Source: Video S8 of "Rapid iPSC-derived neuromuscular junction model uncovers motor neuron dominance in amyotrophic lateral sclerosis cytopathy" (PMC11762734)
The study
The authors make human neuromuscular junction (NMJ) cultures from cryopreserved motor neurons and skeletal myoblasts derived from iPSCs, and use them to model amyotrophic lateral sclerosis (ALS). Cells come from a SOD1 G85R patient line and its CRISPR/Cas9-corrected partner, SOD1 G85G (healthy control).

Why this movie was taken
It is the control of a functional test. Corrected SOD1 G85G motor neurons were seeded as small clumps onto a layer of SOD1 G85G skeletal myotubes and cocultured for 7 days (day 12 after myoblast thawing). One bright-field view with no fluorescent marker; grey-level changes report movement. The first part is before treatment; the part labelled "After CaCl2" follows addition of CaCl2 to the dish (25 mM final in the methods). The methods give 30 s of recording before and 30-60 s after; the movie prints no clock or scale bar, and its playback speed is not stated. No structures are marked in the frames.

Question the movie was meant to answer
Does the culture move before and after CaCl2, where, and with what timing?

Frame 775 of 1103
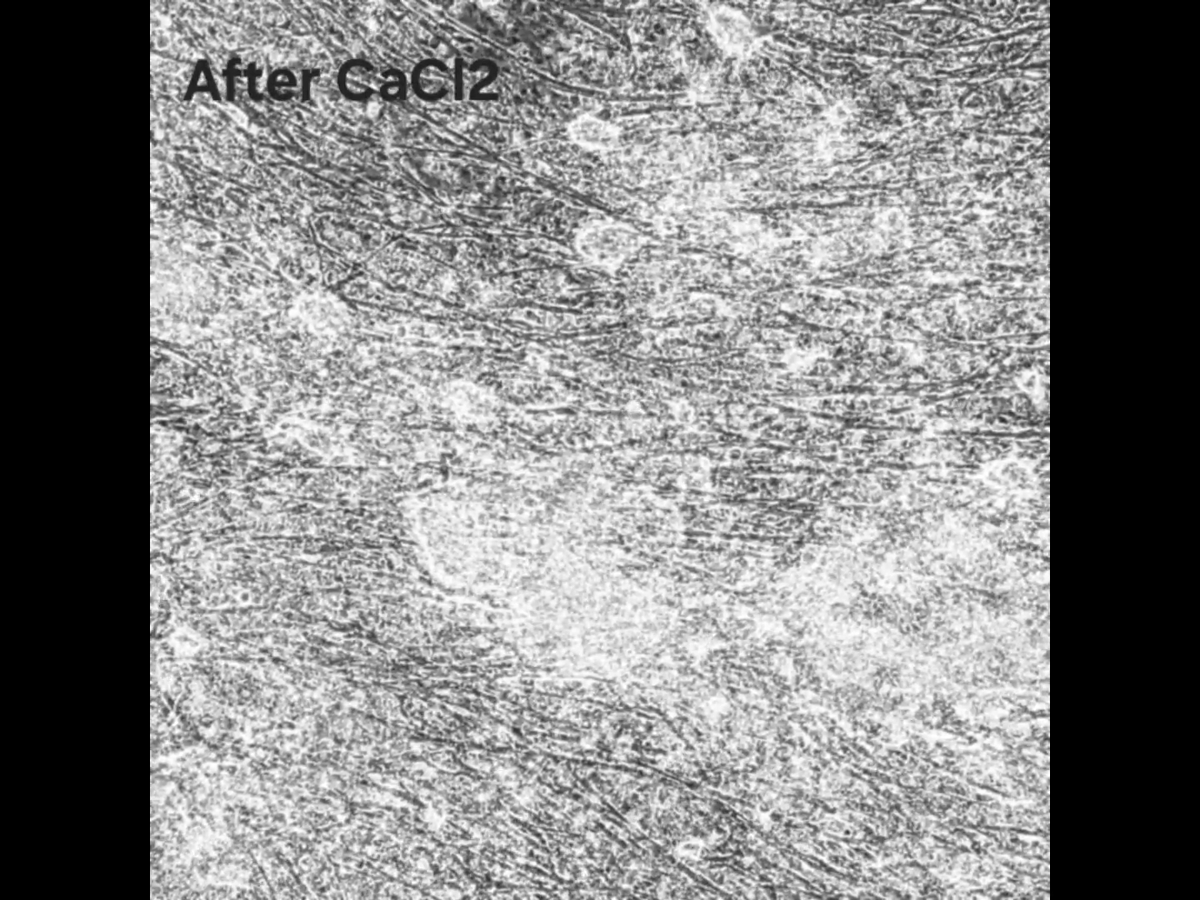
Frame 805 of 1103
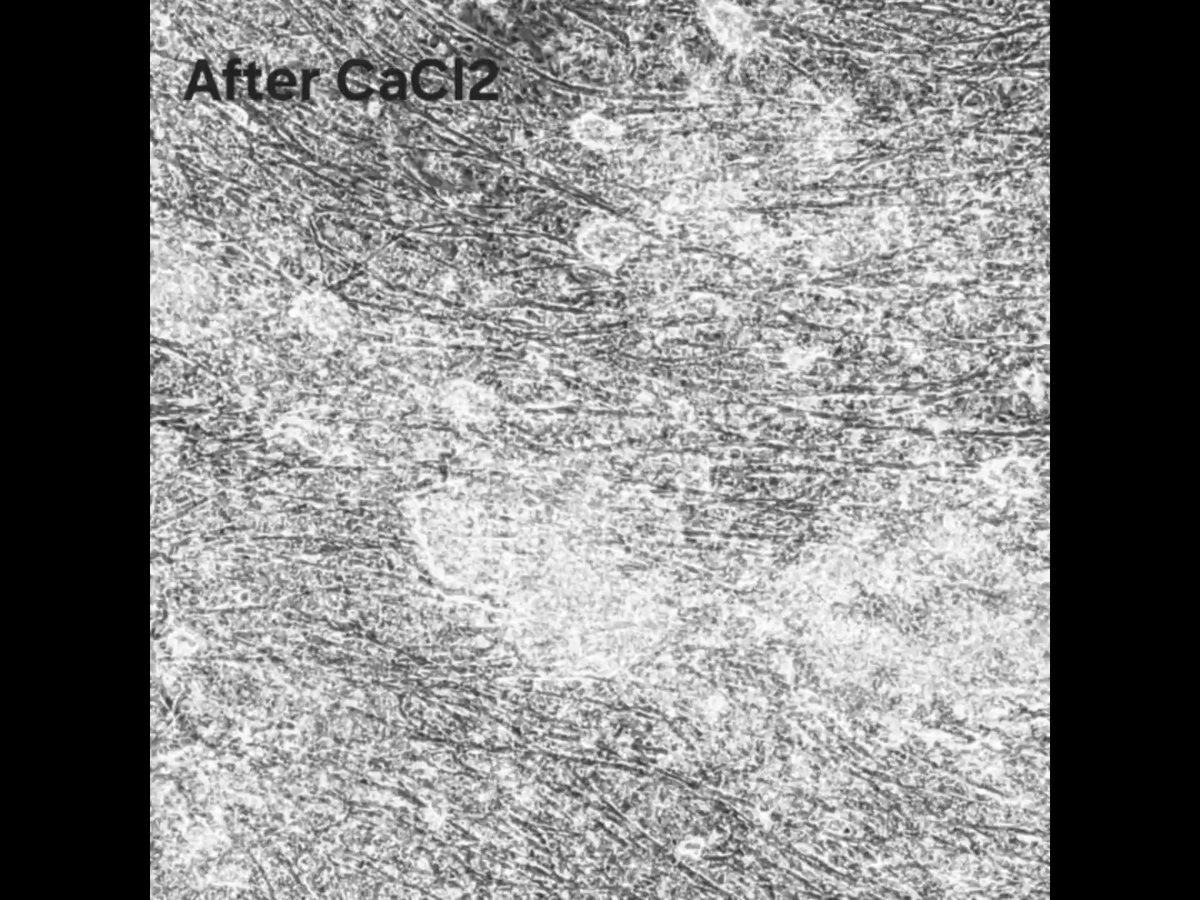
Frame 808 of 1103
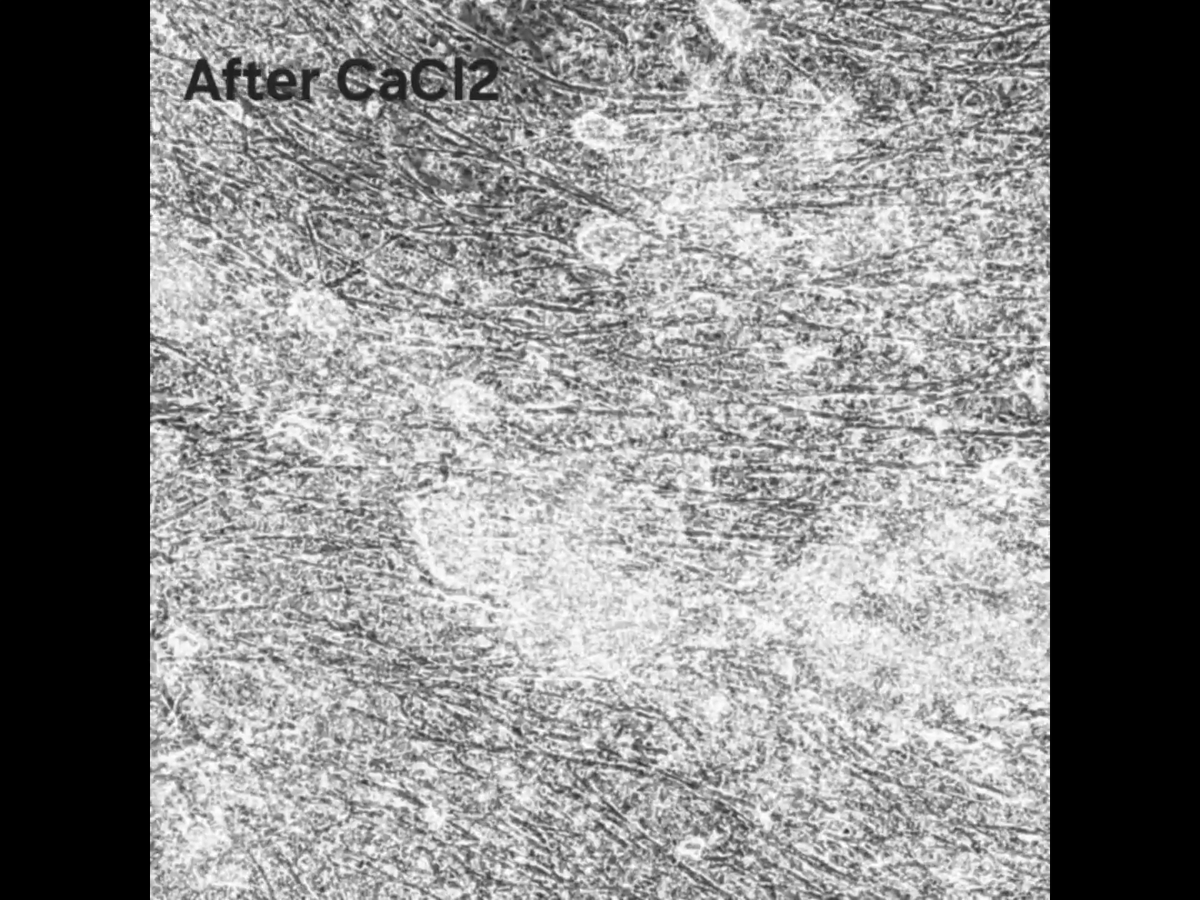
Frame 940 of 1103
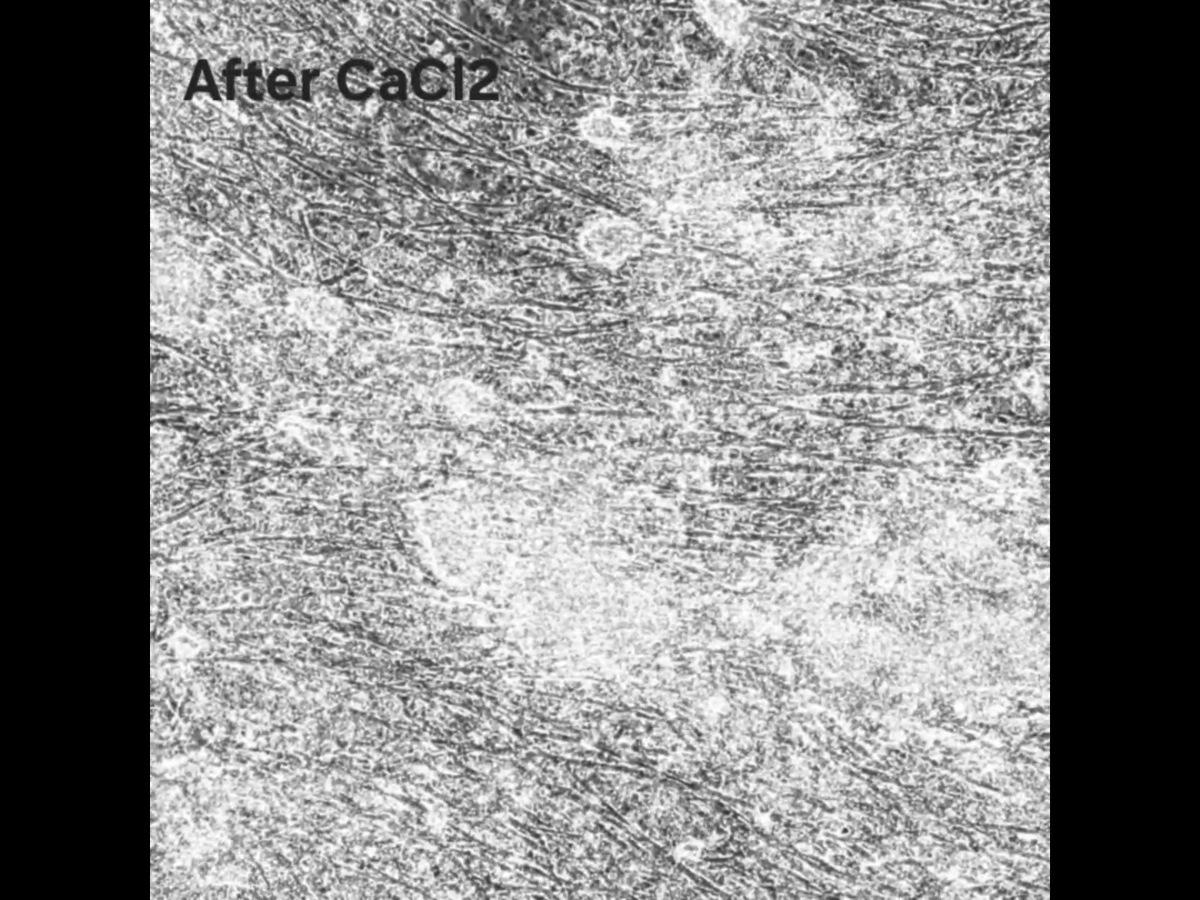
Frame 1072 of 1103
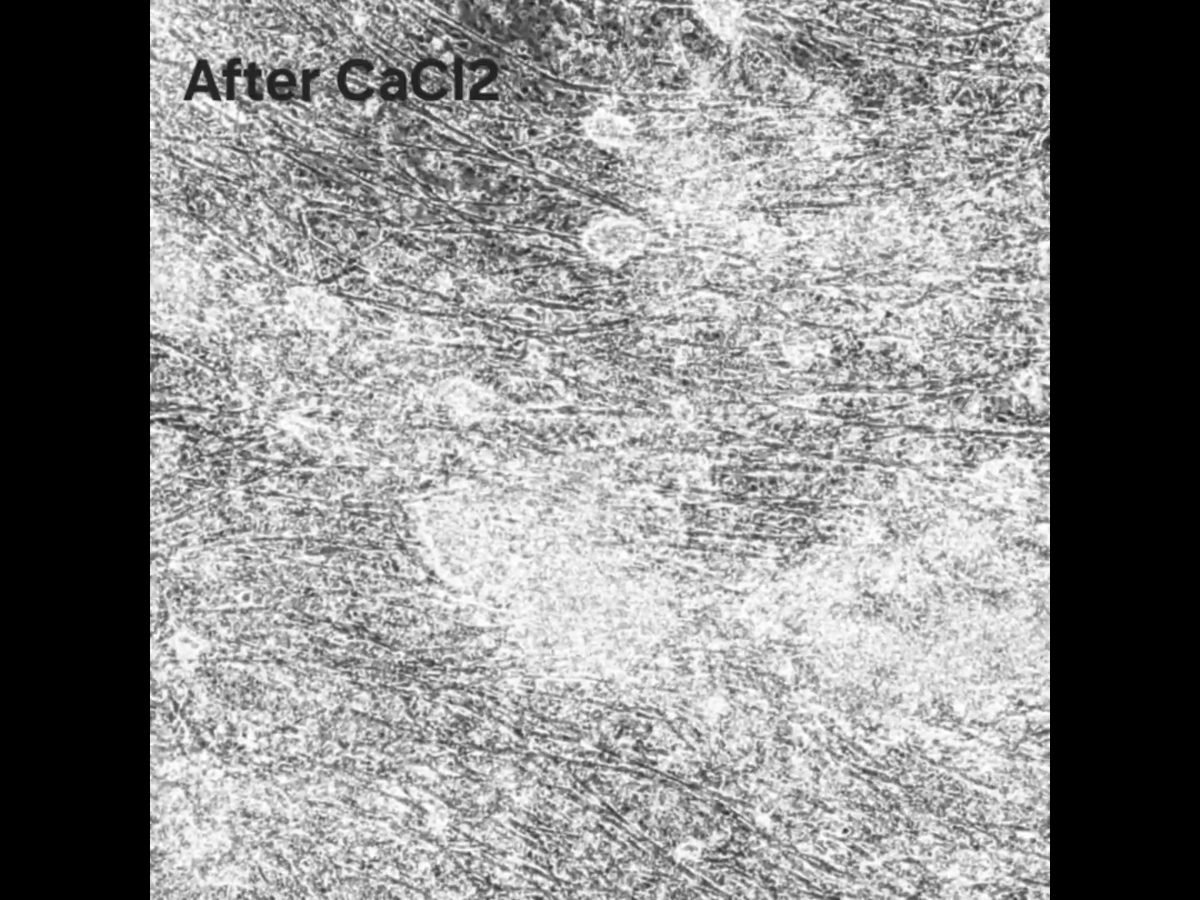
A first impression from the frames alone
One shared beat gives elastic recoil in one region and one-way ratcheting in another. The transverse fibres pull and slide back on each cycle. The ring-like mounds step along their fibres at the same times but hardly recoil, so displacement builds up beat by beat. A common drive is turned into reversible motion in one place and nearly irreversible motion in another. Possible causes are fibres that take up slack and hold it, a contracting group without an elastic antagonist, stick-slip at attachments, or calcium not fully cleared locally. The mechanism is inference. A readout that counts only twitches would miss the ratcheting half.

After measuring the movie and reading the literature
After calcium, muscle sheet shortens in beat-timed steps
In one film of a human muscle and motor neuron culture after a large calcium addition, all tracked places move on one beat, but some spring back after most beats while others keep most of each step; why is not tested.

Tests that would settle the cause (calcium imaging, traction, myosin block, washout) cannot be made from these files. What follows is kinematics from one culture, plus one partial repeat.

The sheet is still until about frame 683, then beats every 36-46 frames. Fibres right of the pale patch jump, hold, and slide back: recoil exceeded half the step in 8 of 9 beats. The two ring-like mounds jump about four frames later and keep most of it: recoil was under half the step in 9 of 9 beats for one and 8 of 9 for the other. Most of their net travel, 16.1 of 17.8 and 12.6 of 14.1 px, falls in beat windows, and their timing matches the right fibres better than any of 2000 scrambled traces. The refuting outcome, smooth drift without steps, is not what is seen, although 1.5-1.7 px was gained between beats. A video-compression refresh at frame 801 is too small to make the step there.

Several results narrow the claim. Early mound steps recoil, the right fibres also keep 2.7-5.7 px, and recoil is a continuum: 35 of 142 grid points return under 40%, 58 return at least 70%, and 49 lie between. So there are not two kinds of tissue. The mounds are the left side of a band converging on a still midpoint, by about 13%, with weak template match at its ends.

In S9, the only other CaCl2 movie with motion that could be tracked, 45 of 61 points returned under 40%, with steps visible but not tested against chance. S13, without beats, creeps smoothly. Without CaCl2, S1 recovers a median 73-79% per contraction, yet some places recover only 30-45%. Kept displacement is therefore not shown to need calcium.

The likeliest cause is ordinary: incomplete relaxation and rising contracture, graded by anchorage and opposing pull. Slip or peeling is close behind; S12 shows holes, and detachment of contracting iPSC muscle is known. Local compression did not predict recoil, and the band had not levelled off.

The paper counts contractions; its Fig. 6K plots grey levels that rise and stay raised, but the retrieved passages do not discuss net displacement. A limited search found no step/recoil split in such cultures. What is left as new is that split and its graded map, in one movie. Its use is as a warning: twitch counts miss lasting shortening.

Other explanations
1. Slip or partial peeling at attachments (plastic rearrangement), ~30%, may coexist. For: abrupt late onset at 735/801; pale areas brighten and blur; band still moving at the end; S12 shows holes in the sheet after CaCl2; contraction-related detachment of iPSC muscle is known. Against: no gap seen opening in S8; part of each early step comes back.
2. Smooth contracture or salt creep coinciding with beats, <5% as the whole account of the mounds, but a small part is possible: 1.5-1.7 px gained between windows, and S13, CaCl2 without beats, creeps smoothly by a median 0.3 and at most ~5.8 px.
3. Compression, focus or drift artefact, <3%.
4. A distinct rectifying mechanism in a distinct region, ~5%. Against: continuum of recoil and early recoil in the mounds.
Remaining probability: mixtures or passive viscoelastic creep under repeated load, which these data cannot separate.

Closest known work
Nearest opened: PMC11762734 (passages and figures): same movie, contraction rate and ROI traces with a rising baseline; no step/recoil split.
PMC11047953 (opened, passages): contractions of iPSC-derived skeletal muscle promote detachment over days, measured by pixel differences; same tissue type, other time scale, no per-beat net displacement.
Left as new after these: only the per-beat split into step and recoil, and its graded spread over one field.
Not opened, abstracts only: PMC4445457 and PMC7403717, ratcheted versus relaxed pulses in Drosophila apical constriction; same kinematic idea in non-muscle tissue. PMC11222430 and PMC7712960: related iPSC models.
Incomplete relaxation and contracture are established textbook knowledge, not looked up in a paper here.

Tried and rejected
Codec refresh as source of steps: rejected. Smooth drift as the full account of the mounds: rejected. Two discrete regions: rejected, continuum. Local compression as predictor of recoil: not supported. Recoil versus net displacement: partly circular, dropped as evidence. CaCl2-specific loss of recoil: not shown, S1 overlaps. S12 tracking lost (end match 0.22). S7 opened but not useful. Checks failed technically. Not run, call budget used up: beat-lock statistics in S9. Seconds per beat not determined.

